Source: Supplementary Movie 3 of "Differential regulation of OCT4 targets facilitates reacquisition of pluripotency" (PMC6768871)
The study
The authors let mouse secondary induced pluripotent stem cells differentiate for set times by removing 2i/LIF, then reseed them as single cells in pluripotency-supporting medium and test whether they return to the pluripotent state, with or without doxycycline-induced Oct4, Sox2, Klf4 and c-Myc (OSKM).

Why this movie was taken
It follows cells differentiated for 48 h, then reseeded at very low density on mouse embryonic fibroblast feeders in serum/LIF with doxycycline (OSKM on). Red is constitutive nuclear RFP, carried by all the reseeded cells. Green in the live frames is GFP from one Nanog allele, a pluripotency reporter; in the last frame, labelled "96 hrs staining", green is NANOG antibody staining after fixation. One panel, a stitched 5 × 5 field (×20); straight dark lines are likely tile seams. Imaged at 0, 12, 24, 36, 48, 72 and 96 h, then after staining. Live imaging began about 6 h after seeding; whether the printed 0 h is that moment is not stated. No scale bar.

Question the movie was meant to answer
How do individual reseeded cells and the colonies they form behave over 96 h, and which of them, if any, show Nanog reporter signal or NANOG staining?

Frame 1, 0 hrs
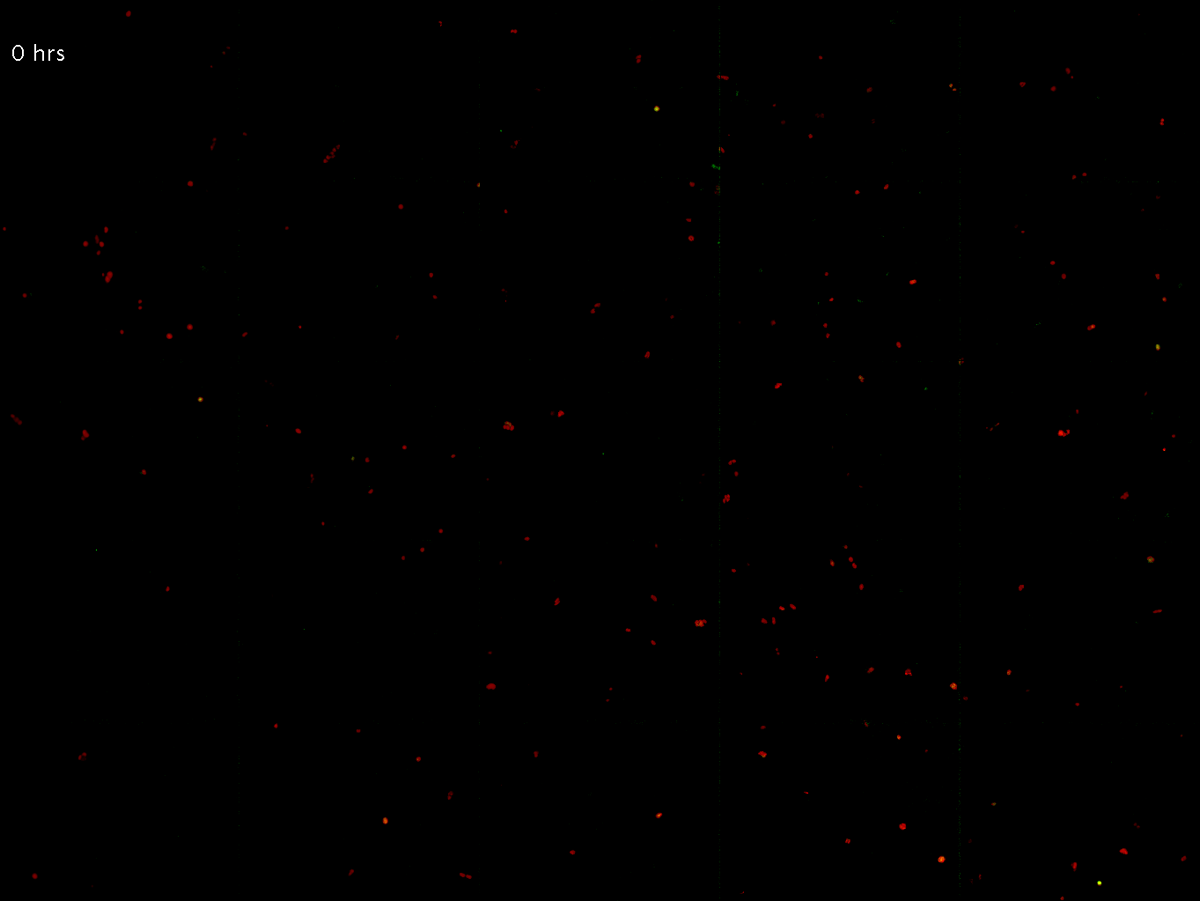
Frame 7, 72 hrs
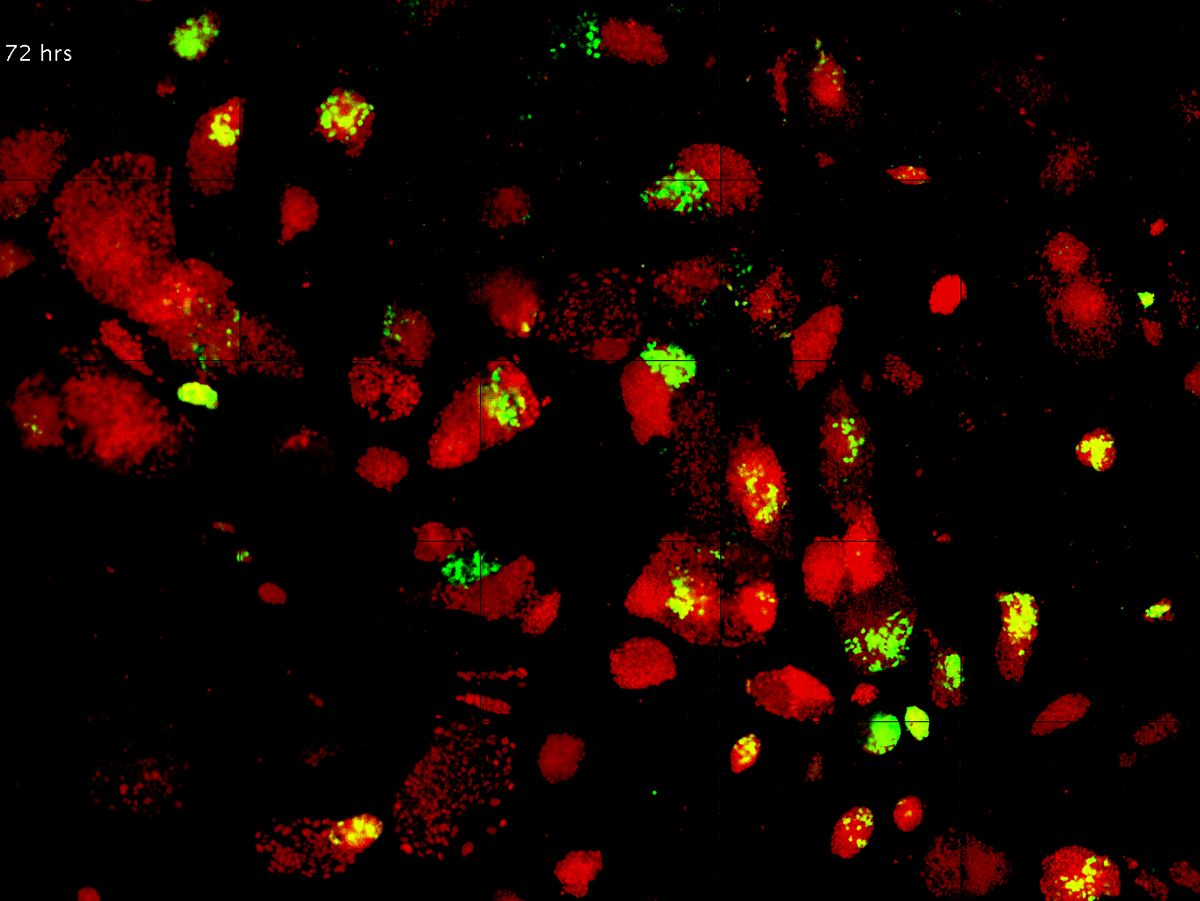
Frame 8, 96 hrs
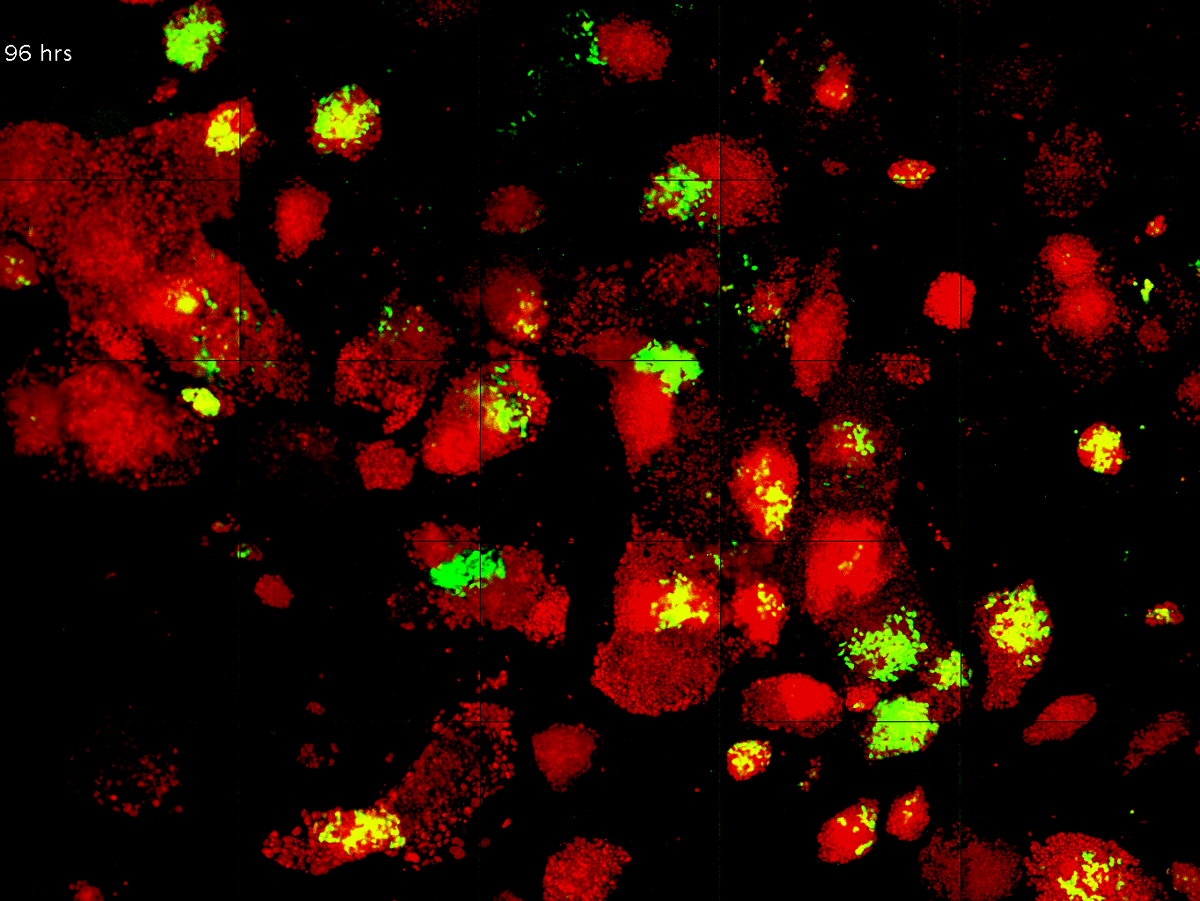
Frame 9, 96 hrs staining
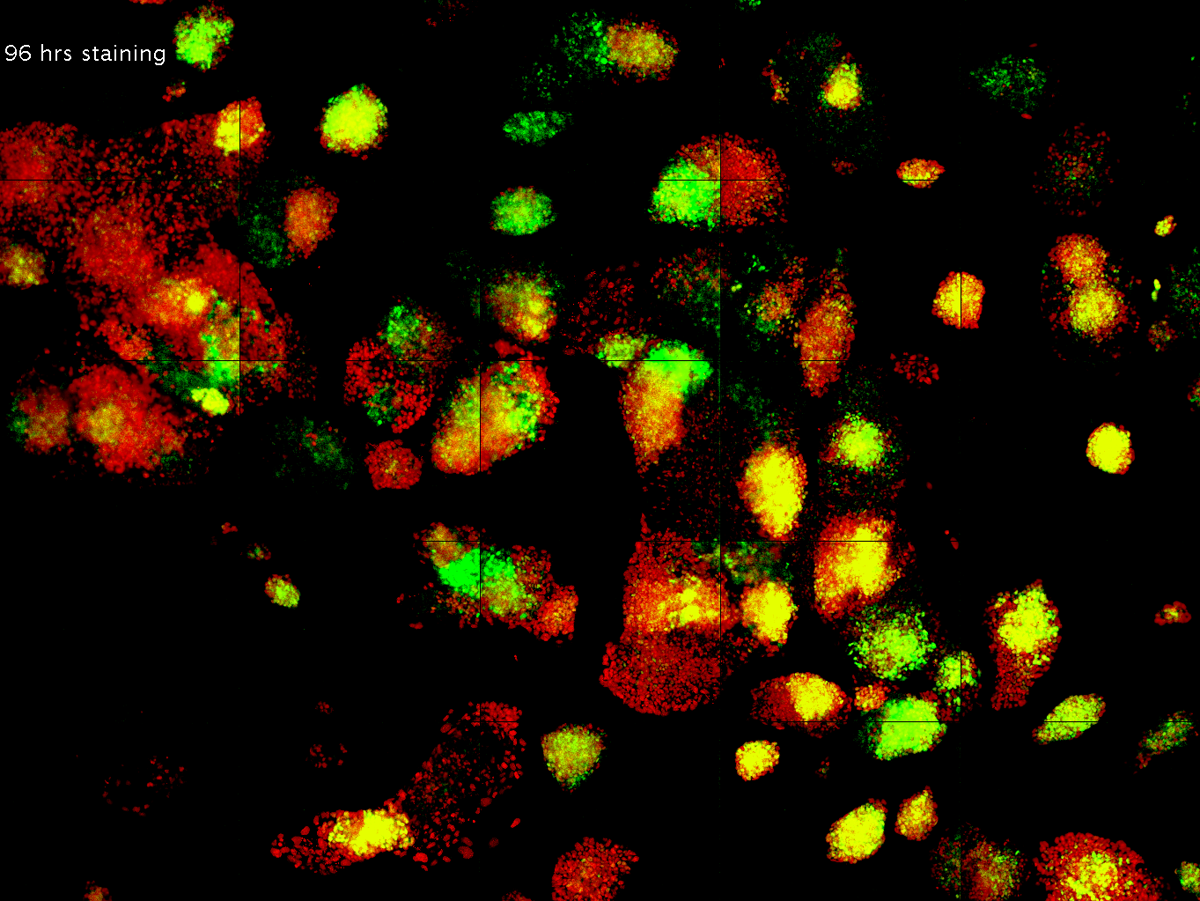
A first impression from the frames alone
A compact colony flattens into a fan within 24 h and is almost NANOG-negative, while its fused neighbour is positive. Seen: at 72 h this is an isolated, compact, GFP-negative oval. By 96 h a much broader, dimmer lobe with individually resolved nuclei occupies its place and abuts the colony above. Its outline grows clearly more than the field average of about 1.6-fold. NANOG is sparse in the lobe but clear in the upper colony. Inference: the compact mound probably spread as a flat sheet, so compactness at one time point does not secure recovery, and a compact-to-flat change may mark failed or lost pluripotency. The frames cannot say whether NANOG was present at 72 h and lost, or never present.

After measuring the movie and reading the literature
Tight stem-cell colony spreads without NANOG
One tight, oval colony of cells being pushed back toward a stem-cell state spread into a broad, looser sheet within a day and almost lacked the stem-cell protein NANOG, which the paper already describes as the usual look of a failed colony.

The event is real but it is one colony. In cells differentiated for 48 h and challenged with OSKM, a strip of cells at 36 h became a compact oval by 48 h and a smooth, isolated, reporter-negative oval at 72 h. At 96 h a broad fan with visible nuclei occupied its place and touched the mixed colony above. Area rose 3.0-fold, or 1.9-fold under the strictest boundary; the field median was 1.66 and maximum 2.54. Mean red fell to 0.83 of its earlier value, yet total red rose 2.5-fold and nuclear spacing did not widen. The colony mostly grew; true flattening is inferred, not measured.

NANOG reached 1.4% of lobe pixels against 62% of the band above. At equal red brightness the gap remains: 5.7 against 23 in the band and 64 across the field. The neighbour is not wholly positive, however: its own thin fringe is equally low.

The wider inference is weak. Tracking, thickness and earlier NANOG cannot be recovered. Across 29 paired colonies neither area gain nor dimming correlated with NANOG. Dimmed colonies were NANOG-low in 3 of 6 cases against 2 of 23 others, but this disappeared when the mask threshold was raised. Among compact, reporter-negative colonies at 72 h, counting this one, 2 of 8 opened and were NANOG-low, one of them cut by the frame; six became 28-75% NANOG-positive by area. That supports only the modest statement that compactness at 72 h did not guarantee NANOG at 96 h. Because 8 of 16 reporter-negative colonies stained well, a silent reporter cannot say whether this colony lost NANOG late or never had it. Some lobe cells may have come from the neighbour.

No other movie allows the test: Movie 2 shows one frame twice, Movie 4 barely grows and trends the opposite way, and Movies 5-6 lack large failing colonies.

The paper already reports the biology. Failed lineages become "loosely defined patches of NANOG- cells", distinct from compact positive colonies, and the bottom row of Fig. 2c shows a tight 48 h colony turning into a loose negative patch by 96 h. Supplementary Fig. 1k shows the 48 h + dox fields. Flattening with loss of ground-state pluripotency is known in ES cells, with the warning that shape and fate can separate. What is left is a late timing in two colonies: ordinary, and too thin to be a finding.

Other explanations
1. Cells from the upper colony's lower fringe make up part of the lobe. At 72 h that fringe already reached y about 645 on the right, and this can inflate area from 1.9 to 3.0-fold. Partial contribution about 50%; as the main explanation about 10%. No nuclear tracking is possible with a 24 h gap.
2. Thinness or display threshold hides NANOG. Against: matched-red lobe 5.7 versus field 64. For: red only stands in for thickness, and the neighbour's thin fringe is equally low at matched red (5.3). About 8%.
3. NANOG present near 72 h, then lost. Cannot be excluded: zero GFP is a weak guide, since 8 of 16 GFP-negative colonies had >30% NANOG pixels at 96 h. About 15%; compatible with spreading.
4. Growth as a monolayer without true flattening. Supported by 2.5-fold integrated red and unchanged nuclear spacing; opposed by lower mean red and more resolved nuclei. About 35% as the better description of the shape change; compatible with a failed lineage.
5. Drift, focus or splice artefact: shift 3 px or less, neighbours sharp. Under 3%.

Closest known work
PMC6768871 (opened): nearest. Same experiment; states the loose NANOG-negative end form and pictures compact-to-loose. What is left as new: only a measurement of one colony between 72 and 96 h and its contact with a positive neighbour. PMC5216394 (opened, passages): flattened mouse ES cells that lose ground-state pluripotency arise spontaneously without 2i; induced surface syntaxin-4 changes shape and lowers nanog with oct3/4 unchanged; flattening and differentiation can be uncoupled. Does not follow reverting colonies. PMC5647349 (opened, passages): time-lapse shape used to detect iPSC colonies; the passages returned do not describe compact colonies flattening. PMC1762325 (abstract only): ES cells kept from forming colonies on E-cadherin remain pluripotent, so flat form alone is not proof. PMC6536455 (abstract only): compact Oct4-GFP iPSC clones spread in microgravity; different trigger.

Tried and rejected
Area fold versus NANOG, n=29: rho 0.02. Red fold versus NANOG: rho 0.23, p 0.23; not improved in 16 GFP-negative colonies (rho 0.17, p 0.52). Dimming versus NANOG-low: Fisher p 0.046 at mask thresholds 20-25 but 0.54 and 0.48 at 35 and 50; rejected as unstable. Area versus NANOG in compact GFP-negative colonies: rho -0.61 to -0.83, n=7-8, p 0.01-0.15; too small and post hoc. Red at 72 h versus NANOG: rho 0.51, p 0.005, exploratory. Movie 2: 72 and 96 h frames identical. Movie 1: integrated red jumps 7-fold, a scaling change. Movie 4: area fold 0.89, n=11; rho 0.67 (p 0.03) between area fold and NANOG runs opposite to the compact-subset trend, but the colonies barely grow and staining is weak. Nuclear density and spacing did not show thinning.

